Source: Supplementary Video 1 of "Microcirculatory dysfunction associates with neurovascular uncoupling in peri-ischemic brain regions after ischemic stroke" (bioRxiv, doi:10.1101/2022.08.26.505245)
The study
The authues close a branch of the middle cerebral artery for one hour in awake, head-fixed female C57BL/6 mice with a cranial window, and examine blood flow and neurovascular coupling before, during and after the occlusion. The artery is clotted by a focused 520 nm laser (6 µm spot) after Rose Bengal injection.

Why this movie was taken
It follows surface blood flow in one mouse by laser speckle contrast imaging, without a fluorescent marker. Title cards may appear. Left: blood flow index (blue low, red high; 0 to 800), with an arrow at the photothrombosis site and three dashed boxes. Right: change in flow index over a grey image; yellow to red are increases of 25 to 100%, green to blue decreases of 25 to 100%; smaller changes are uncoloured. Bottom: percent change over time (minutes) in the boxes, in matching colours; an arrow marks occlusion onset, about 3 min. The printed clock reaches 18 min 20 s. Occlusion imaging was at 5 Hz, 3 µm per pixel.

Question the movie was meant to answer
How does cortical blood flow change over time and space when the artery is occluded?

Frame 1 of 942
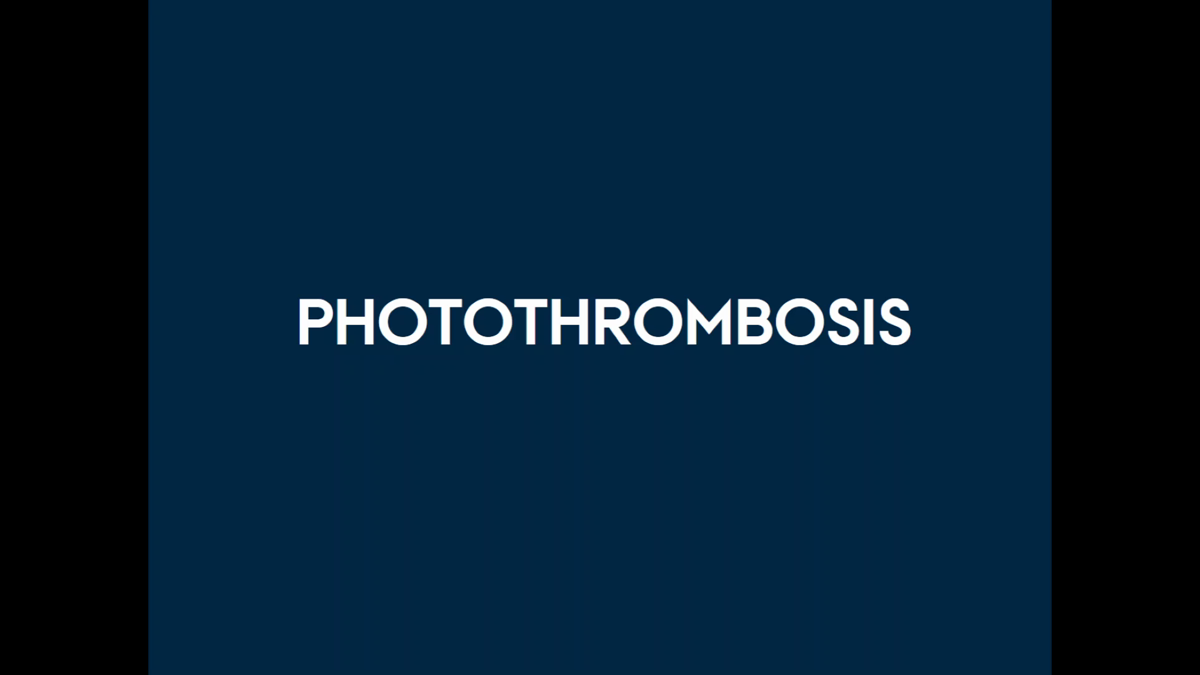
The mouse cortex stores almost no fuel, so its neurons depend on a constant supply of oxygen and glucose from the blood. Branches of the middle cerebral artery spread over the brain surface, joined end to end by collaterals to neighbouring arterial territories, and feed penetrating arterioles that supply the capillary bed before surface veins drain it. Arteriolar smooth muscle and capillary pericytes set resistance, responding to pressure and to signals from active neurons and astrocytes; in an awake animal this control is free of anaesthetic. Moving red cells blur the laser speckle, so the flow index reports relative perfusion near the surface.

The experiment will clot one branch. Excited by green light, Rose Bengal produces singlet oxygen that injures the endothelium, and platelets then aggregate on the damaged wall. The test is how deeply and how fast downstream flow falls, how far the deficit spreads, and whether collaterals can sustain the margins. A later fall away from the clot could also reflect vasoconstriction, for instance during a spreading depolarization, which flow imaging cannot identify by itself.

This frame is only a title card naming photothrombosis, so it shows no tissue; the cortex is presumably at its pre-occlusion baseline when imaging begins.

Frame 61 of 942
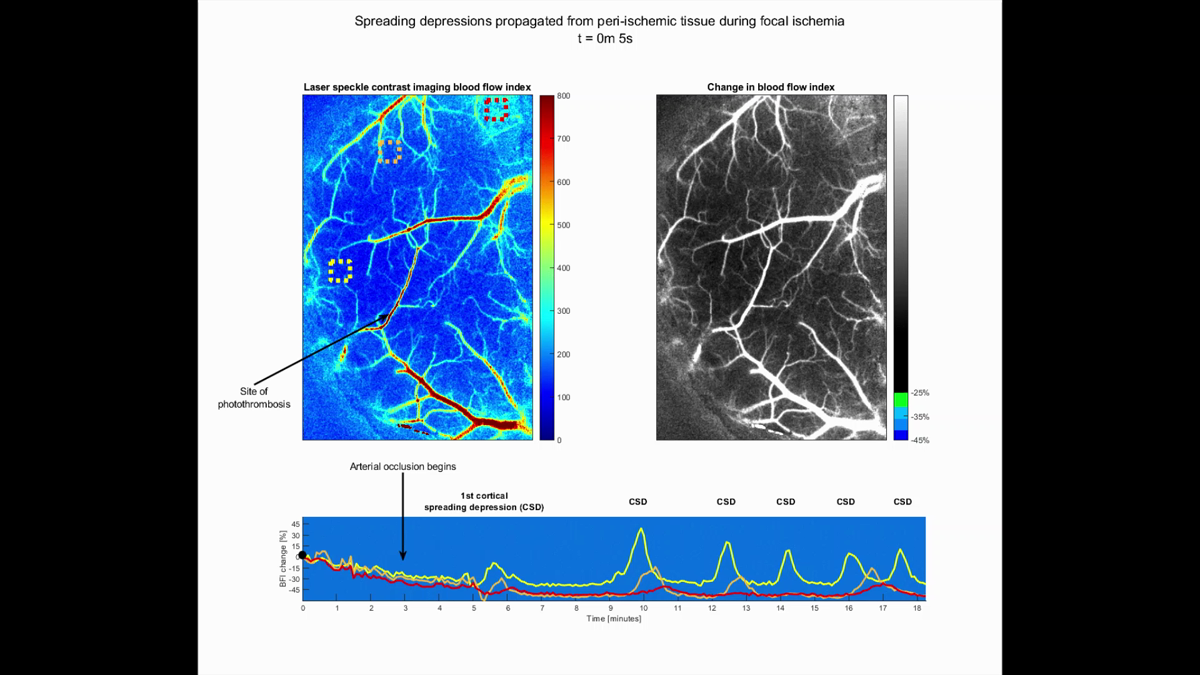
The cortex is still at its pre-occlusion baseline, with its surface circulation open. At 5 s the branch targeted for clotting carries fast flow along its whole visible length, and the large trunks reach the top of the index range. The tissue between them reads much lower, roughly 100 to 200, because its signal comes from slower capillary and arteriolar flow averaged with static tissue. Speckle cannot by itself separate arteries from veins, so some trunks may be draining veins.

The change map is uncoloured, so no region has lost a quarter of its flow; its scale here marks only decreases of 25 to 45%. The three boxes sample tissue at increasing distance from the target, which will test how far a deficit extends. Their traces are printed in advance with the marker at time zero, so the later falls and labelled spreading depressions have not happened yet.

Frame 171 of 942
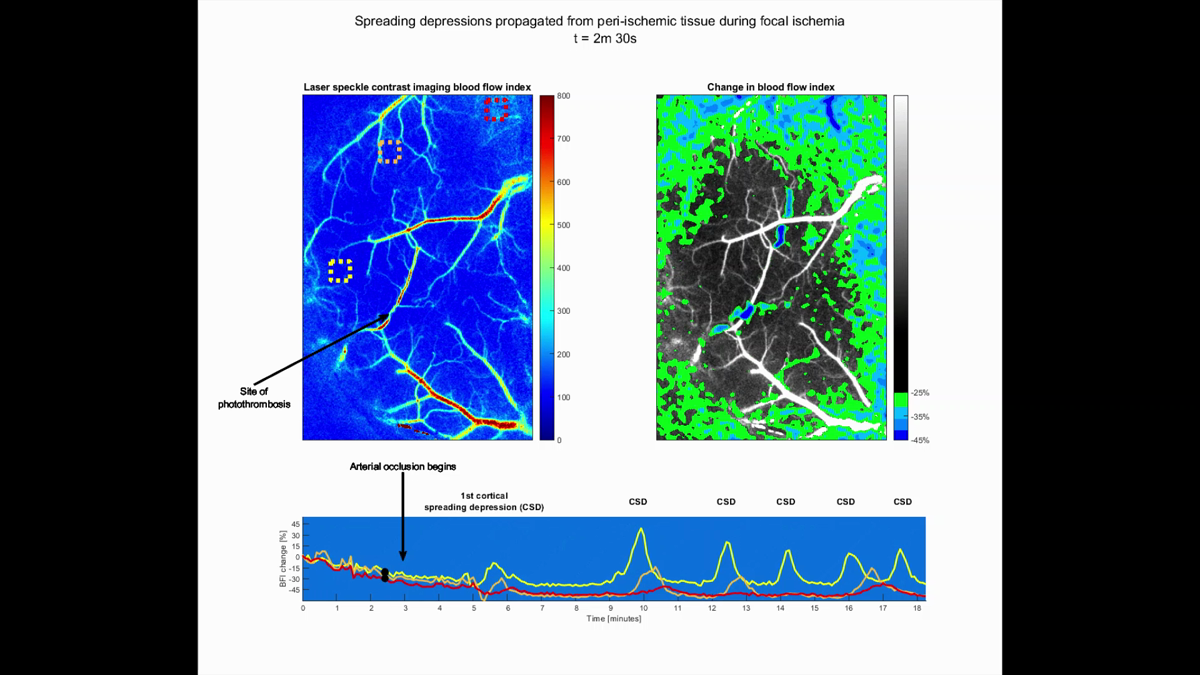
The target artery is already losing flow before its marked occlusion at 3 min, probably because platelets are narrowing it without sealing it. By 1 min 15 s, the segment at the laser site and a nearby side twig have dropped by more than 25%. By 2 min 30 s the deficit has shrunk back toward the site but deepened there, while the branch just above it has recovered past the threshold. An unstable thrombus that partly breaks up and reforms could do this. At the same moment the artery's own fine end twig, which crosses the large trunk, loses more than half its flow although the branch feeding it is fast again. A clot fragment carried along the branch and lodged there would fit, though shifted pressures could also do it.

The cortex also loses flow gradually, from the field's margins inward, while tissue around the target is largely spared. The box farthest from the clot falls most, to about -30%, against about -20% in the yellow box, so local clotting alone does not explain this. Falling arousal or blood pressure, widespread constriction, or drifting focus or illumination could contribute. No travelling wave of flow change is visible.

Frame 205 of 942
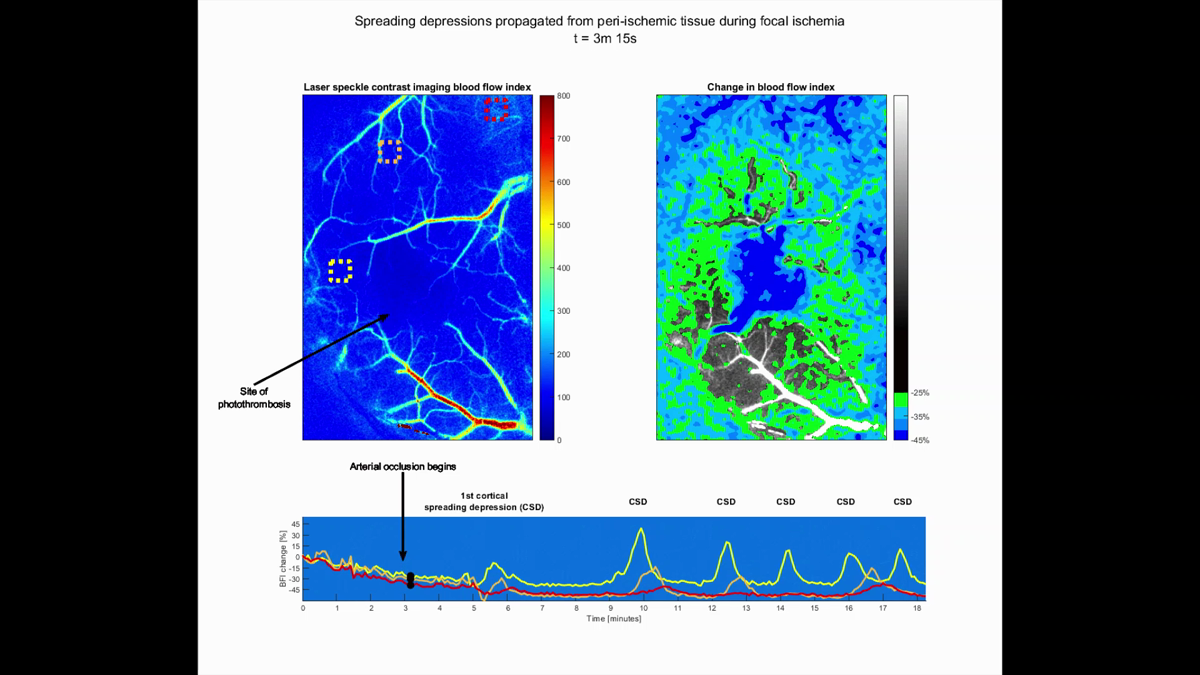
The thrombus now closes the target artery, and an ischemic core forms in the tissue it served. At 2 min 45 s the whole branch between the laser site and the large trunk falls more than 45%, along with its side twig. By 2 min 55 s flow has re-entered at the laser site and fades along the branch toward the trunk, which supports an unstable clot. By 3 min 5 s the branch has failed again, and by 3 min 15 s the deep deficit has filled into a compact tissue patch, as would follow when its penetrating arterioles lose driving pressure.

The core lies only on the trunk side of the clot, and the returning flow was strongest at the site, so blood probably runs from the site toward the trunk. The artery's end twigs cross the trunk instead of clearly emptying into it, and the trunk slows by about a fifth as the artery fails, so the trunk may be a vein draining this territory. The vascular tree on the other side of the clot keeps fast flow and its tissue is relatively spared. The boxes keep drifting down without a clear wave, so the tissue collapse alone does not show depolarization.

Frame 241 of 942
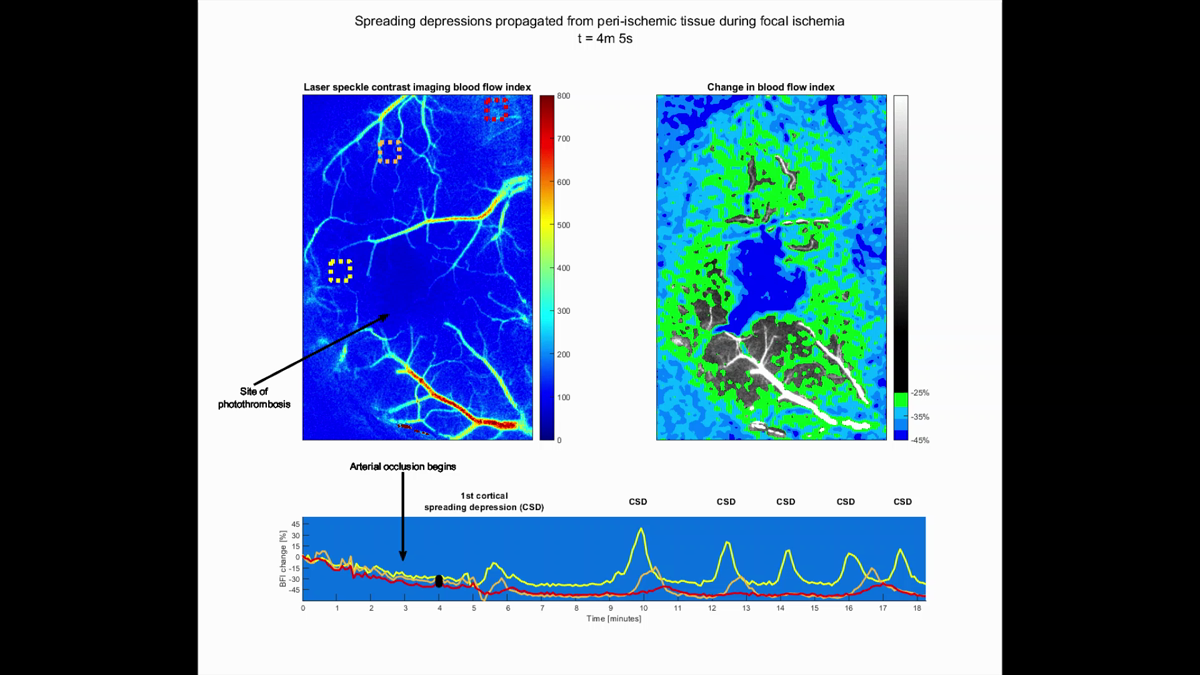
The ischemic core now persists, but its border moves as collaterals and the unstable clot change how much blood reaches it. Between 3 min 25 s and 3 min 35 s the artery's hairpin of end twigs refills from its trunk end while the branch nearer the clot stays empty, and the core contracts there. Blood is probably entering backward from small collaterals beyond the trunk. From about 3 min 35 s to 3 min 45 s a trickle also returns at the laser site, still far below half its first flow. By 4 min 5 s both have faded and the core has refilled to nearly its earlier extent, although one fine twig crossing the trunk keeps flowing. A change in blood pressure alone fits less well, because the far margin does not recover as the core shrinks.

The vascular tree beyond the clot keeps its flow, and the boxes level off near -30 to -40%. Neurons in the core are probably running down ATP and ion gradients, but no flow wave yet leaves its border.

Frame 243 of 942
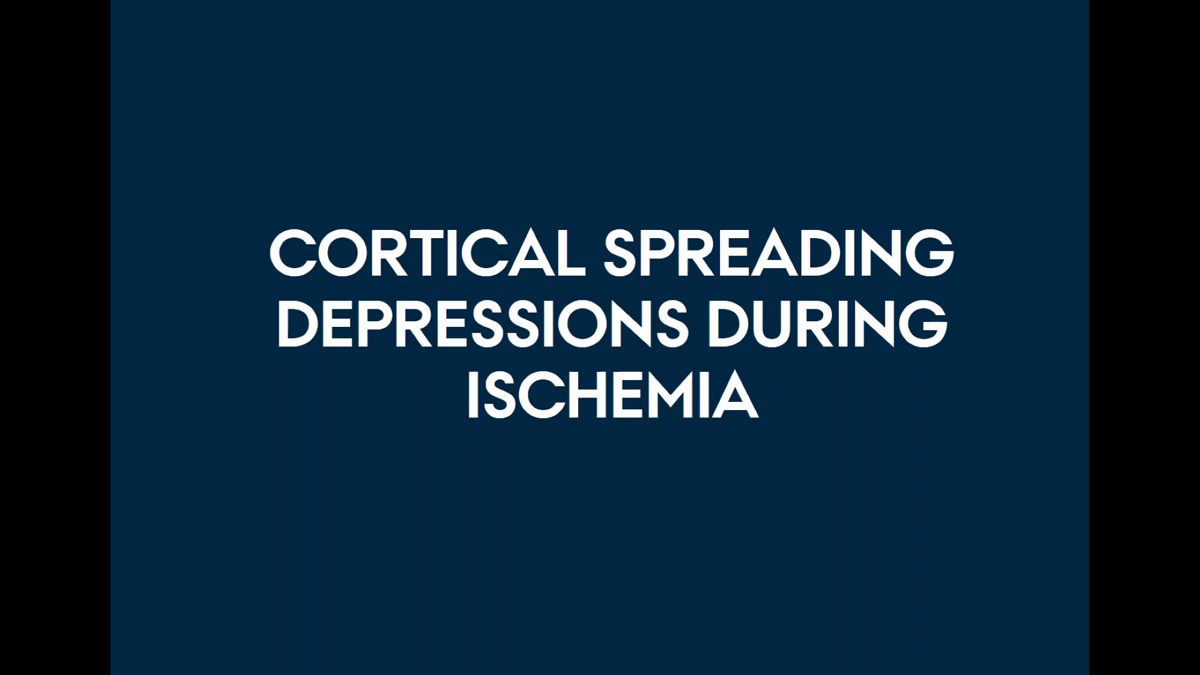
This title card shows no tissue, so it gives no new evidence about the core, last seen at 4 min 5 s still more than 45% down. It names cortical spreading depressions as the next subject.

In ischemic cortex generally, ATP shortage slows the Na+/K+ pump until neurons and glia can no longer clear potassium and glutamate. Neighbouring cells then depolarize in turn, and the wave advances at a few millimetres per minute. Arterioles in well-supplied tissue usually dilate after it passes, whereas in poorly supplied tissue high potassium and low nitric oxide can make them constrict, deepening the deficit just as the pumps need more energy.

A flow change that leaves the core's border and reaches the boxes in sequence at that speed would support such a wave. A simultaneous change everywhere would suggest blood pressure or arousal instead. Flow imaging would still show only the vascular response, not the depolarization.

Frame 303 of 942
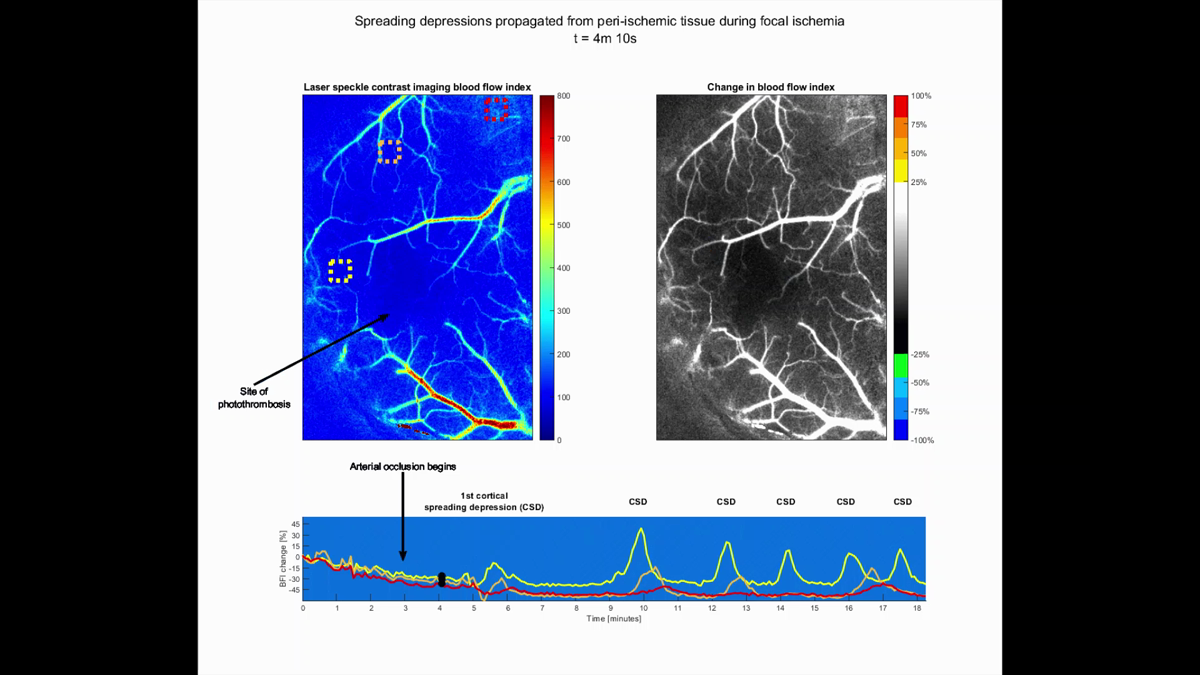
The ischemic core is still starved of blood at 4 min 10 s, only five seconds after the last view. Tissue between the large trunk and the vascular tree beyond the clot has the lowest flow in the field, and the target branch no longer shows a flowing channel across it. Vessels on both sides still carry blood, so a steep perfusion gradient surrounds the core. Cells along that rim probably still have polarized membranes but little energy reserve, the condition in which spreading depolarizations commonly ignite in other ischemic cortex.

The uncoloured change map does not mean recovery: it has almost certainly been re-referenced to the occluded state, so it will now show changes on top of the ischemia. The boxes remain about 27 to 37% below their original baseline, least in the yellow box, and no flow wave has begun. The authors' heading places the waves' origin in peri-ischemic tissue, which the coming frames must test.

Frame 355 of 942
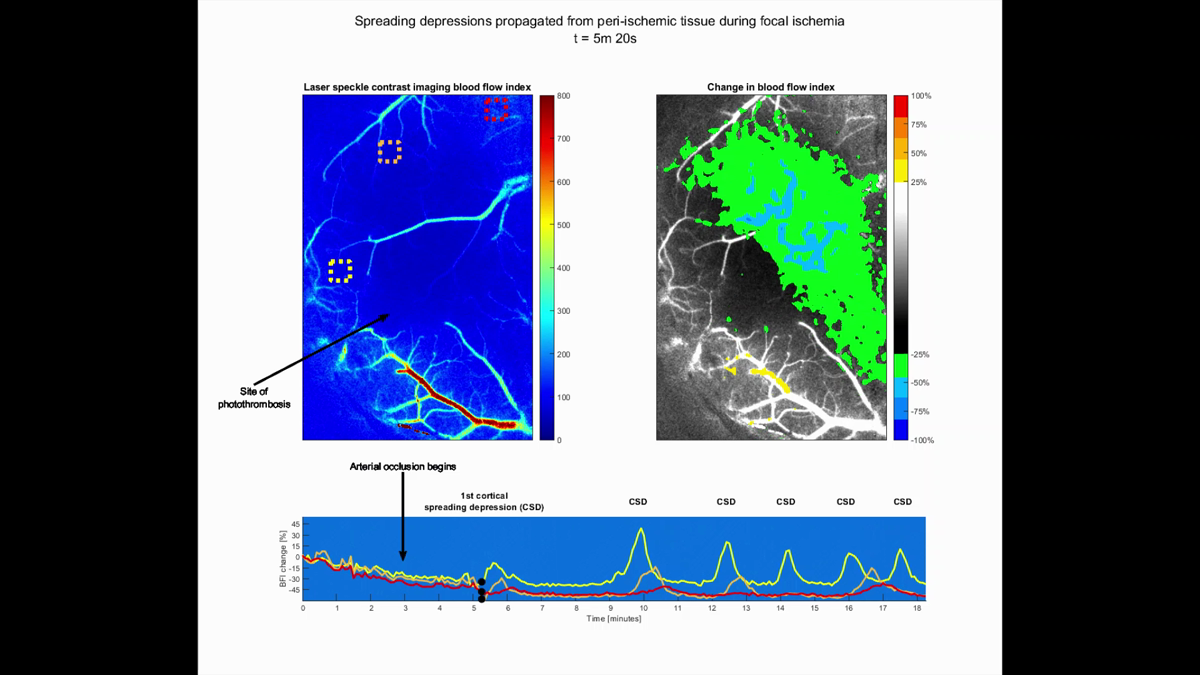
The cortex beside the ischemic core undergoes a spreading collapse of flow, the constrictive response expected from a first spreading depolarization in poorly supplied tissue. A small rise comes first: near 4 min 45 s to 4 min 55 s the tree beyond the clot and the yellow-box flank gain roughly 10%. By 5 min 5 s a branched deficit appears between the core and the large trunk, and by 5 min 20 s it has crossed the trunk in a broad band, reaching the orange box (near -58%) but largely sparing the yellow one. The deepest losses keep a branching, vessel-like pattern, so small surface arterioles are probably constricting. The trunk loses over 40%, as expected if it is a vein draining the collapsing tissue.

The start is near the core's border, but the core itself falls another 15 to 25% by 5 min 5 s, before the orange box reaches its low. The flow record therefore does not exclude an origin inside the core. The vascular tree beyond the clot dips too at 5 min 5 s, then gains over 25% along its main vessel by 5 min 20 s. A brief general fall may have contributed, but the opposite signs that follow need a regional cause.

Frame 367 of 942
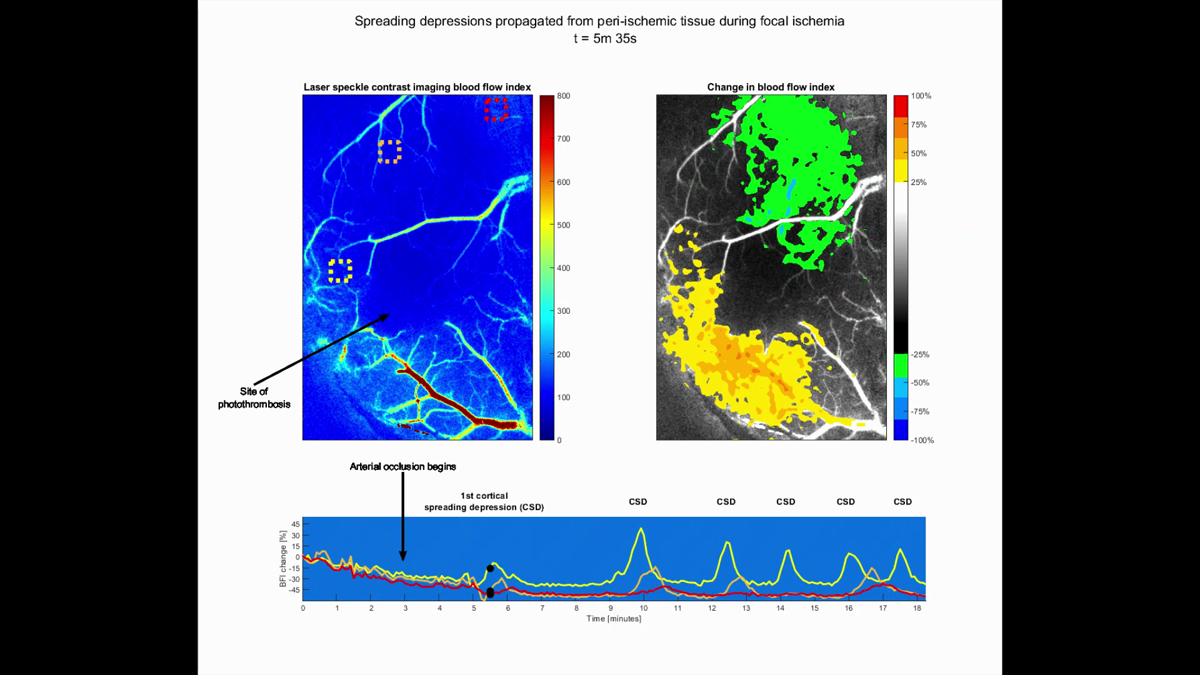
The cortex now answers the spreading disturbance in two opposite ways, depending probably on how much perfusion each region has left. In the better-supplied vascular tree beyond the clot, the gain begins along its main vessel at 5 min 20 s, fills the surrounding tissue by 5 min 30 s, then extends along the core's flank to the yellow box, which climbs from about -33% to -15%. This progressive spread favours arteriolar dilation accompanying a depolarization over simple diversion of flow, although diverted blood may add to it.

On the trunk side the low-flow zone travels: it advances away from the core while clearing first at its edge along the core's opposite flank, as a moving band of constriction would. The trunk regains flow by 5 min 35 s and the orange box recovers slightly, so vessels behind the band are probably relaxing as cells repolarize. The red box, which fell about 10 points as the collapse spread, stays near -50%. The core regains what it had just lost, a change too small for the map's threshold, so its vessels still respond weakly; speckle cannot show whether its cells depolarized.

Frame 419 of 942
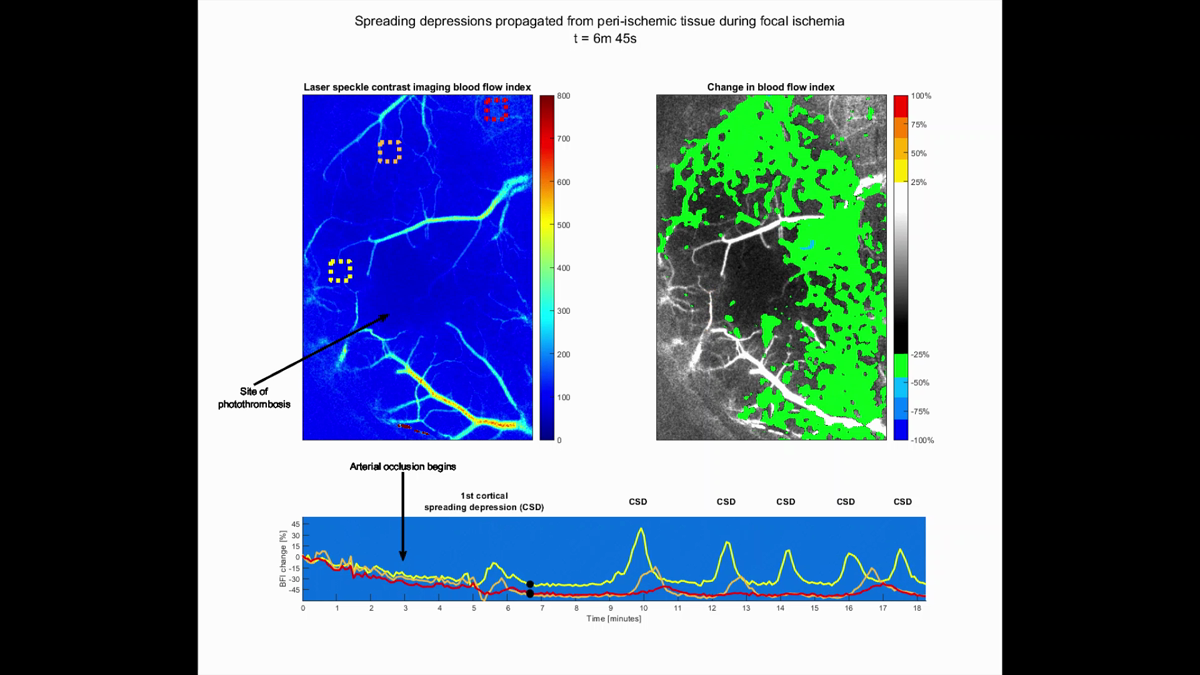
The cortex passes from the first spreading disturbance into a broad, lasting undersupply, probably the oligemia that follows spreading depolarization in other cortex. First both responses end: by 5 min 50 s the flow gain has shrunk to patches along the core's flank and the trunk-side deficit has almost cleared, supporting the idea that its constriction was easing. The orange box has a brief recovery after the yellow box's larger rise, as a delayed dilation there would produce.

From about 6 min 10 s, flow falls again, first along small surface vessels in several separate places, then through the tissue between them. By 6 min 45 s the loss covers much of the trunk side and the side of the field nearer the large vessel roots, with the yellow box near -37% and the other two near -50%. This vessel-first pattern suggests renewed arteriolar constriction, perhaps driven by prostanoids or other vasoconstrictors. Its near-simultaneous, scattered onset is unlike a single advancing front, so a pressure drop may contribute, although the yellow-box flank is relatively spared. The core loses a further 15 to 20%, below the map's threshold, so the undersupply reaches it too.

